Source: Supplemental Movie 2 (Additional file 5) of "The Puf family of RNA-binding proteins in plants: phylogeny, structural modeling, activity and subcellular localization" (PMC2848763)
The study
The authors catalogue the Puf RNA-binding proteins of Arabidopsis and rice, model their RNA-binding domains, test RNA binding in vitro, and express Arabidopsis Puf (AtPum) proteins as GFP or RFP fusions in plant epidermal cells to see where they go in the cell.

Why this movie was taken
It is the drug-treated companion to a movie of AtPum18-RFP in an untreated onion epidermal cell. Arabidopsis AtPum18 fused to RFP was expressed transiently from a 35S promoter after particle bombardment. Peeled onion epidermal layers were floated on medium with latrunculin B, which disrupts actin filaments (methods state 1 nM). Single greyscale epifluorescence panel; bright signal is AtPum18-RFP. Actin itself is not labelled. 40x or 63x objective. The companion movie was taken at 4 frames per second and shown in real time; the rate here is not stated. No clock or scale bar is visible in the frames checked.

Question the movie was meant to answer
How is AtPum18-RFP signal distributed, and how does it behave over time, in a cell treated with an actin-disrupting drug?

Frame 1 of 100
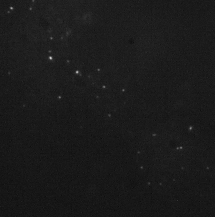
The onion epidermal cell has gathered AtPum18-RFP into discrete cytoplasmic particles: a few dozen puncta, two much brighter than most, stand out against almost no diffuse signal, and no labelled nucleus is evident. Puf proteins elsewhere bind sequences in mRNA 3' untranslated regions and repress translation or promote decay, so these puncta are plausibly RNA-protein granules. Nothing here marks RNA or a granule protein, however, and strong 35S expression could also drive the fusion protein to aggregate. The brighter particles probably hold more protein or sit nearer focus, while the hazy ones probably lie deeper in the cell.

A mature onion cell is mostly vacuole, with cytoplasm squeezed into a thin cortical layer and strands crossing the vacuole. The particles' loose, diagonal scatter may follow that cytoplasm, though no cell edge is visible. In such cells myosin XI motors normally pull organelles along actin bundles, and the resulting streaming carries other particles along. Latrunculin B binds actin monomers and starves filaments of subunits, so the test is whether AtPum18 particles still travel or only jiggle by diffusion. The stated 1 nM is low, and actin is unlabelled, so filament loss must be inferred. One frame establishes distribution, not mobility.

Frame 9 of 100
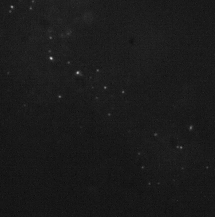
No AtPum18-RFP particle is travelling. Over eight frame intervals nearly every punctum stays in its own neighbourhood, shifting by about its own width or less. The shifts point different ways: the two brightest particles edge one way, a nearby one moves the opposite way and others barely move, so neither bulk streaming nor stage drift explains them all. The close pair at the far end of the scatter stays a pair, and the second bright particle keeps its dim companion.

This is what small, passive bodies jostling in still cytoplasm would do, and it fits loss of the actin tracks that myosins need. Staying put is not proof of that loss, however: in the untreated companion cell most granules also keep to small neighbourhoods, and only about a quarter of those followed travel many times their own width. The drug's expected mark is therefore the absence of that travelling minority. In untreated onion cells fast particles stream at about 2.5 micrometres per second [PMC2504477]; the rate here is unstated, so the jostling cannot be put on the same scale. Some particles may also be loosely tethered or crowded by other structures.

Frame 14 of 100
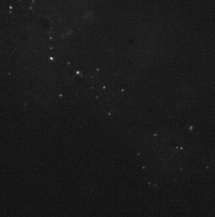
The AtPum18-RFP particles still jostle locally without travelling across the cell, and they differ in mobility. The two brightest barely shift, while a dim particle beside the brightest one moves away from it by slightly more than its own width. It covers most of that distance in the first three frames, then hovers. At the far end of the scatter, two dim particles close about a third of the gap between them, mostly because one of them moves, while the bright close pair nearby loosens slightly.

These mixed approaches and separations argue against one shared stream. If brightness partly reflects size, larger granules should diffuse more slowly, and tethering or crowding could also hold some in place. The dim particle's short run could be a chance diffusive excursion, a local cytoplasmic flow or a brief pull along surviving actin, so a complete stop to motor-driven movement is not proven. No particle visibly fuses or splits.

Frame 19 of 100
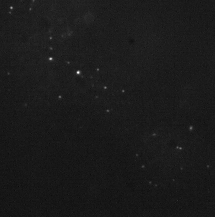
The AtPum18-RFP particles keep making short, uncoordinated excursions, and the close pair now shows that these can reverse: after loosening earlier, its members draw nearer by about a third of their gap while staying distinct. The dim neighbours of the brightest particle stay almost in place, so the short run seen earlier did not become sustained travel.

The largest new shift belongs to a mid-scatter particle, which moves slightly more than its own width, fastest at first, then turns sideways, while a particle across the scatter drifts the opposite way. Bending, unequal paths fit diffusion or weak local cytoplasmic flow better than motors hauling cargo along continuous actin bundles, though five intervals cannot exclude slow or brief pulls.

The brightest punctum is elongated and its long axis swings, so it may be an irregular granule tumbling, or two touching particles too close to resolve. The second brightest gains about half its signal in the last interval alone without becoming narrower, while shifting by less than its own width. A jump that abrupt is better explained by movement in depth, of the granule or of a close partner, than by gain of protein.

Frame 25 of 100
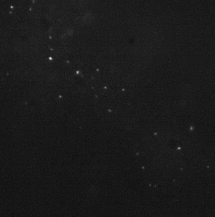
The close pair of AtPum18-RFP particles at the far end of the scatter has come together into one brighter, unresolved spot. Its members stay distinct at first, then close the remaining gap over the last three intervals, meeting near their former midpoint. Mutual approach after earlier loosening and tightening is what two bodies diffusing in a small space, perhaps loosely linked, could do. The added brightness fits summed signal from both. Liquid-like RNA granules elsewhere can fuse on contact, but these may only be touching, or overlapping at different depths; renewed separation would argue against fusion.

Elsewhere the particles still wander locally: one of two dim particles nearby shifts about its own width while its partner moves less. The second brightest particle dims, recovers and dims again in place, supporting depth changes rather than protein gain or loss. The elongated brightest particle tilts again without travelling. No long-range transport has resumed.

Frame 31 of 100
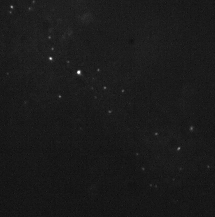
The second brightest AtPum18-RFP particle is probably being joined by light from a close partner: over the last four or five intervals its spot brightens steadily, more than doubling in signal, until it outshines the former brightest. The spot becomes broader rather than sharper as it brightens, and its centre shifts toward its dim companion by less than a granule's width. A single granule coming into focus should narrow, so a second body overlapping it, or rising into the focal plane beside it, explains this better. The other particles do not brighten with it, which rules out a change in illumination. The companion is now barely separable; it looked too weak to supply the gain, unless it had been well out of focus. New RFP or recruited protein is unlikely if this took only seconds. Brightness is therefore a poorer guide to granule size than I suggested earlier.

The spot formed by the far-end pair stretches along a new diagonal axis and looks nearly two-lobed partway through. This favours two touching or overlapping bodies that turn together over complete fusion. Elsewhere, neighbouring particles make small shifts in opposing directions, so the cytoplasm still shows jostling rather than streaming.

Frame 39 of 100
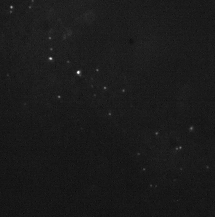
The far-end pair of AtPum18-RFP particles comes apart again, so the two had been touching or overlapping, not irreversibly fused. The joint spot first turns its long axis, then becomes two-lobed about halfway through the interval and opens a clear gap in the last few frames. Each member is dimmer than the combined spot, which supports summed light rather than added protein. Simple liquid droplets that had coalesced would be unlikely to split this way without force. The particles may have gel-like or solid surfaces, or may simply have passed at different depths. Repeated meeting and parting suggests confinement in a small cytoplasmic pocket or a loose link.

Below the brightest particle, two dim neighbours shift the same way by about their own width, while a brighter one beside them stays put and another nearby moves the opposite way. That could be weak local flow or coincident diffusion; no cell-wide streaming has returned. The brightest particle keeps its dim companion, so those two also remain distinct.

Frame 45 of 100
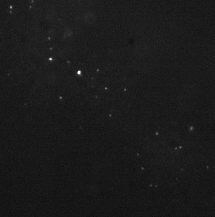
Several mid-scatter AtPum18-RFP particles now share a weak drift, so the cytoplasm may carry a slow local flow as well as jostling. The brightest particle and most of its neighbours end slightly displaced toward the same side, by up to about their own width. Particles at both ends of the scatter hold position or go the opposite way, which argues against stage drift. Individual paths still differ: one goes sideways and then turns, another loops partly back. This looks more like diffusion on a faint local current than cargo on tracks; surviving actin could drive such a current, but so could passive settling.

The far-end pair widens its gap a little, supporting separate bodies. The brightest particle enlarges and brightens over the last three frames while absorbing its dim companion's outline, probably through overlap and a focus change rather than proven fusion. The second brightest swings its long axis without travelling, consistent with rotation of an irregular or paired granule.

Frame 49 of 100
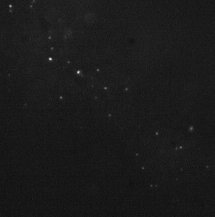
The brightest AtPum18-RFP particle and its dim companion prove to be separate bodies again, so their apparent merger was overlap or contact. Over these four intervals the bright spot shrinks and dims steadily, while the companion emerges first as a bulge and then as a faint tail beside it. The second brightest particle holds its intensity, which argues against bleaching or a change in illumination. Since the companion is too weak to account for the whole loss, the bright granule has probably also moved in depth. Like the far-end pair, which stays parted, these granules show no sign of coalescing on contact.

The weak drift shared by mid-scatter particles does not persist: one now moves outward by about its own width, a close neighbour edges the opposite way and others barely move. That weakens the case for a steady local current and favours transient flow or diffusion. Long-range transport is still absent.

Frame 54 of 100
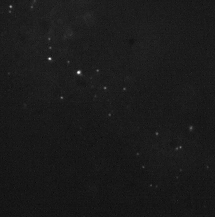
The brightest AtPum18-RFP particle and its dim companion overlap again, repeating the meeting and parting seen before. The bright body flickers first, brightening for one frame and dropping to its lowest at the next, then grows brighter and rounder while the companion, swinging around its flank, shrinks to a faint bulge. Since the second brightest particle stays steady, overlap plus movement in depth explains this better than protein recruitment. Their persistent association suggests a loose link or a shared pocket of cytoplasm, although two bodies can also stay near each other by chance for this long.

The two dim particles lined up beside the second brightest close about a fifth of their gap, one sliding sideways while the other approaches from the far side. A particle across the scatter drifts inward by about its own width, mostly in the last three intervals, while the far-end pair tightens slightly but stays distinct. These gradual, differently directed movements remain consistent with constrained diffusion or weak local flow; no particle makes a sustained run.

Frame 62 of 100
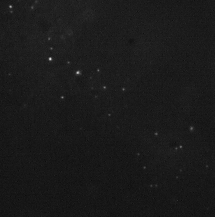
The brightest AtPum18-RFP granule and its dim companion begin to separate for another round, so their association remains reversible. The bright body stays compact through most of the interval, then dims over the last two or three frames as the companion reappears as a faint lobe on its flank. The second brightest granule holds its intensity while its long axis turns, so the dimming is local, probably reduced overlap plus movement in depth.

Other neighbours also reverse course: the two dim particles lined up beside the second brightest regain part of the gap they had closed, mainly because the nearer one slides sideways, and the far-end pair loosens by roughly a quarter. Over eight intervals most displacements remain within about one particle width. That alone would not separate free from hindered diffusion, but the movie so far is now long enough to try: the typical squared displacement less than doubles between eight and thirty-two intervals, where free diffusion would quadruple it. Crowding or loose tethering in the thin cytoplasm probably restrains most granules. No granule resumes directed travel.

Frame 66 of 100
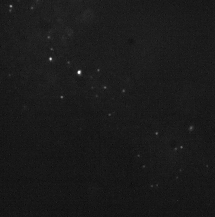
The brightest AtPum18-RFP granule and its companion fall back together, so the separation I described as beginning was aborted. Most of the change comes in the first interval: the companion's lobe disappears, and the bright body grows brighter as it shifts by less than its width toward the lobe's side. It then stays bright and slightly elongated, as two closely overlapping bodies would be. The second brightest granule does not brighten with it, so illumination is not the cause. Such a jump is too abrupt for likely protein recruitment; overlap plus a small movement in depth explains it better. These granules are therefore not locked in place: the cytoplasm still lets them move locally in depth as well as sideways.

The two dim particles lined up beside the second brightest widen their gap by about a fifth, mainly because the outer one moves away, and the far-end pair loosens by about a quarter. Another dim particle swings around a brighter partner near the opposite end. These local rearrangements still fit constrained diffusion; no granule makes a long run.

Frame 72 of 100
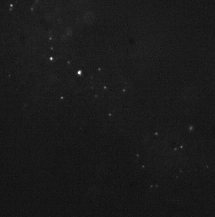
The AtPum18-RFP granules remain in local, reversible motion, and the outer of the two dim particles above the second brightest shows it best. It moves back toward the other by nearly its own width, mostly in the first two or three intervals, then hovers, undoing about the same fraction of the gap it had just opened. A motor pulling along a continuous actin track would more often produce persistent travel; a quick excursion, a pause and no further advance fit diffusion in a confined pocket better. A brief pull on a remnant filament is still possible.

The brightest granule stays bright and nearly in place, with its companion now at most a faint shoulder on its flank, so their contact has lasted without clear evidence of fusion. The far-end pair loosens only slightly, and a particle beside the brightest drifts opposite to an isolated one across the scatter, again arguing against shared streaming.

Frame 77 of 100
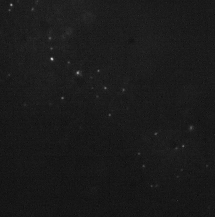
The brightest AtPum18-RFP granule and its companion are working loose again, so the contact that had lasted until now was still reversible. The bright body fades progressively, most clearly over the last three intervals, and edges away from its partner by less than its own width while the companion spreads out as a hazy lobe on the opposite flank. The second brightest granule keeps its intensity as its long axis tilts, which argues against bleaching or a lighting change. The companion's broad, blurred outline suggests that part of this complex is moving out of focus as well as sideways. Loss of RFP is a less likely explanation, because similar dimming has recovered before.

Elsewhere, a dim particle near the opposite end swings away from its brighter partner, widening their gap by nearly half. A particle beside the brightest granule moves about its own width in a different direction from nearby particles. The cytoplasm still permits local wandering, without sustained transport.

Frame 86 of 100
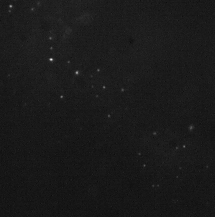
The loosened AtPum18-RFP complex does not come fully apart, so last note's "working loose" was another partial excursion. The companion's hazy lobe stays on the bright granule's flank for most of the interval, while the bright body flickers, brightening and fading twice by roughly a third, and ends close to where it began. Only at the end does the lobe nearly vanish, leaving a compact spot. The companion has probably slipped into overlap or out of focus; nothing shows that it fused or dissolved.

Small shifts differ by region: several mid-scatter particles edge one way, while the far-end pair and the two dim particles near it edge the opposite way, all by less than about their own width. That rules out stage drift alone; a weak local flow is possible, but a shared shift this small could also arise by chance. Those two dim particles travel together, yet their gap narrows and reopens, so they are not rigidly joined. At the opposite end, the dim particle and its brighter partner regain part of their closeness. With almost no time left, no granule has made a sustained run.

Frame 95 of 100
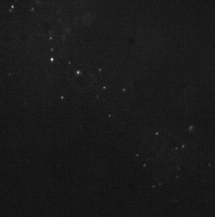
The granule I have called second brightest, now the brightest, turns its long axis by about sixty degrees while shifting by less than its own width. Most of the turn comes in the first few frames. An irregular body, or two touching granules too close to resolve, could do this by rotational diffusion; whatever keeps it in place does not hold it rigidly. The former brightest granule shows haze on its flank again late in the interval, so its companion was probably overlapping or out of focus, not lost.

At the far end, the two dim particles widen their gap by nearly half, mainly because one moves, while the bright pair there tightens slightly. Two particles midway along the scatter move about their own width in opposite directions. With the movie nearly over, AtPum18-RFP remains in separate granules that turn, meet and part locally without long-range transport. This fits disrupted actin-based motility, although filament loss itself remains unseen.

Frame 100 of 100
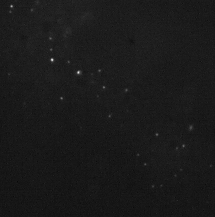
The cytoplasm keeps AtPum18-RFP granules in local motion to the end. The former brightest granule brightens, fades and brightens again, ending somewhat brighter than it began the interval, as its companion's haze becomes a distinct lobe on one flank; the two remain recognisable bodies after repeated contacts. The brightest granule barely changes, so this again suggests altered overlap or depth rather than gain or loss of protein.

An isolated particle across the scatter moves outward by about its own width along an arc, first drifting one way and then curving back, while its nearest neighbour scarcely moves. At the far end, two neighbouring dim particles shift in opposing directions. These curved, unmatched paths fit hindered diffusion, with no need for a shared flow.

Over the movie, AtPum18-RFP stays punctate without any sustained run, so granule maintenance probably does not require long-range transport. The untreated companion cell also holds most of its granules in place, but a minority there make long, nearly straight runs, and that minority is what this cell lacks. The difference is consistent with latrunculin disrupting actin-based motility; with one cell of each kind, unlabelled actin and an unstated frame rate here, filament loss and diffusion speed remain unmeasured.

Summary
The onion epidermal cell holds AtPum18-RFP in a few dozen cytoplasmic puncta, plausibly RNA-protein granules, although overexpression aggregates are possible. In such cells myosin motors on actin normally drive streaming. In this treated cell the granules only jostle locally from frame 1 to frame 100. Most end within one or two granule widths of where they began, and many excursions reverse: one mid-scatter granule shifts by frame 25 and is back by frame 49. The far-end close pair overlaps at frame 25, has parted by frame 39 and ends about twice as far apart as at first. A bright granule and its dim companion alternate between separation and overlap, brightest around frames 45 and 65 to 72 and two-lobed again at frame 100. A weak shared drift near frame 45 is gone by frame 49; otherwise neighbouring granules move independently. Successive steps show no lasting direction, and displacement grows more slowly than free diffusion would allow, so hindered diffusion fits best. Times are frame numbers, since the rate is unstated.

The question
AtPum18-RFP is punctate in the treated cell, with little diffuse signal and no evident labelled nucleus; in the untreated companion the nucleus is intensely bright, so it probably lies outside this view. The granules wobble, turn, meet and part, but none travels across the cell. Frames 1, 25, 49, 72 and 100 show this directly, because most of the same granules can be recognised in roughly the same places. The companion sharpens the comparison. Its AtPum18-RFP is punctate too, so the drug is not needed to make the puncta. Most of its granules also stay local, but about a quarter of those followed (7 of 29) travel clearly farther in 80 frames than any of 29 granules here, and other granules coming from near its nucleus run almost straight along shared paths. What is missing here is that travelling minority. This fits loss of actin-based transport; in pollen tubes, 3 nanomolar latrunculin B leaves lipid droplets with only residual wobbling [PMC10346980]. It is not proof: actin is unlabelled, there is no pre-treatment period, each condition is one cell, and the fields differ. Real speeds cannot be given without the frame rate and scale.

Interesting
1. Granules touch or overlap without lasting fusion (far-end pair, frames 25 to 39; bright granule and companion, frames 45 to 100). The far-end pair's joint brightness roughly equals the sum of its members. The other bright spot broadens and shifts as it brightens, as if a second body joins it. They may have gel-like or solid surfaces, or may pass at different depths. Confidence is low to moderate. Fast three-dimensional imaging would separate contact from overlap, and photobleaching part of a granule would test internal mixing.

2. Granules stay in small neighbourhoods: typical squared displacement rises about two and a half times between 8 and 64 frames, where free diffusion would give eightfold, though a few granules wander farther. Something other than intact actin, such as endoplasmic reticulum, microtubules or the thin cortical layer, may confine them. The non-travelling granules of the untreated cell jiggle less per frame than those here. If rate and magnification match, which is not stated, actin may normally steady resting granules as well as move others. Confidence is moderate for confinement and low for its cause. Calibrated tracking in several cells, with markers for both structures and added oryzalin to remove microtubules, would test this.

3. Granules neither visibly form nor dissolve, and brightness changes look like focus or overlap. Assembly may be stable without long-range transport, or the fusion protein may be aggregated. Confidence is moderate for stability during this clip. Native-promoter expression, an RNA-binding mutant and P-body or stress-granule markers would distinguish these possibilities.

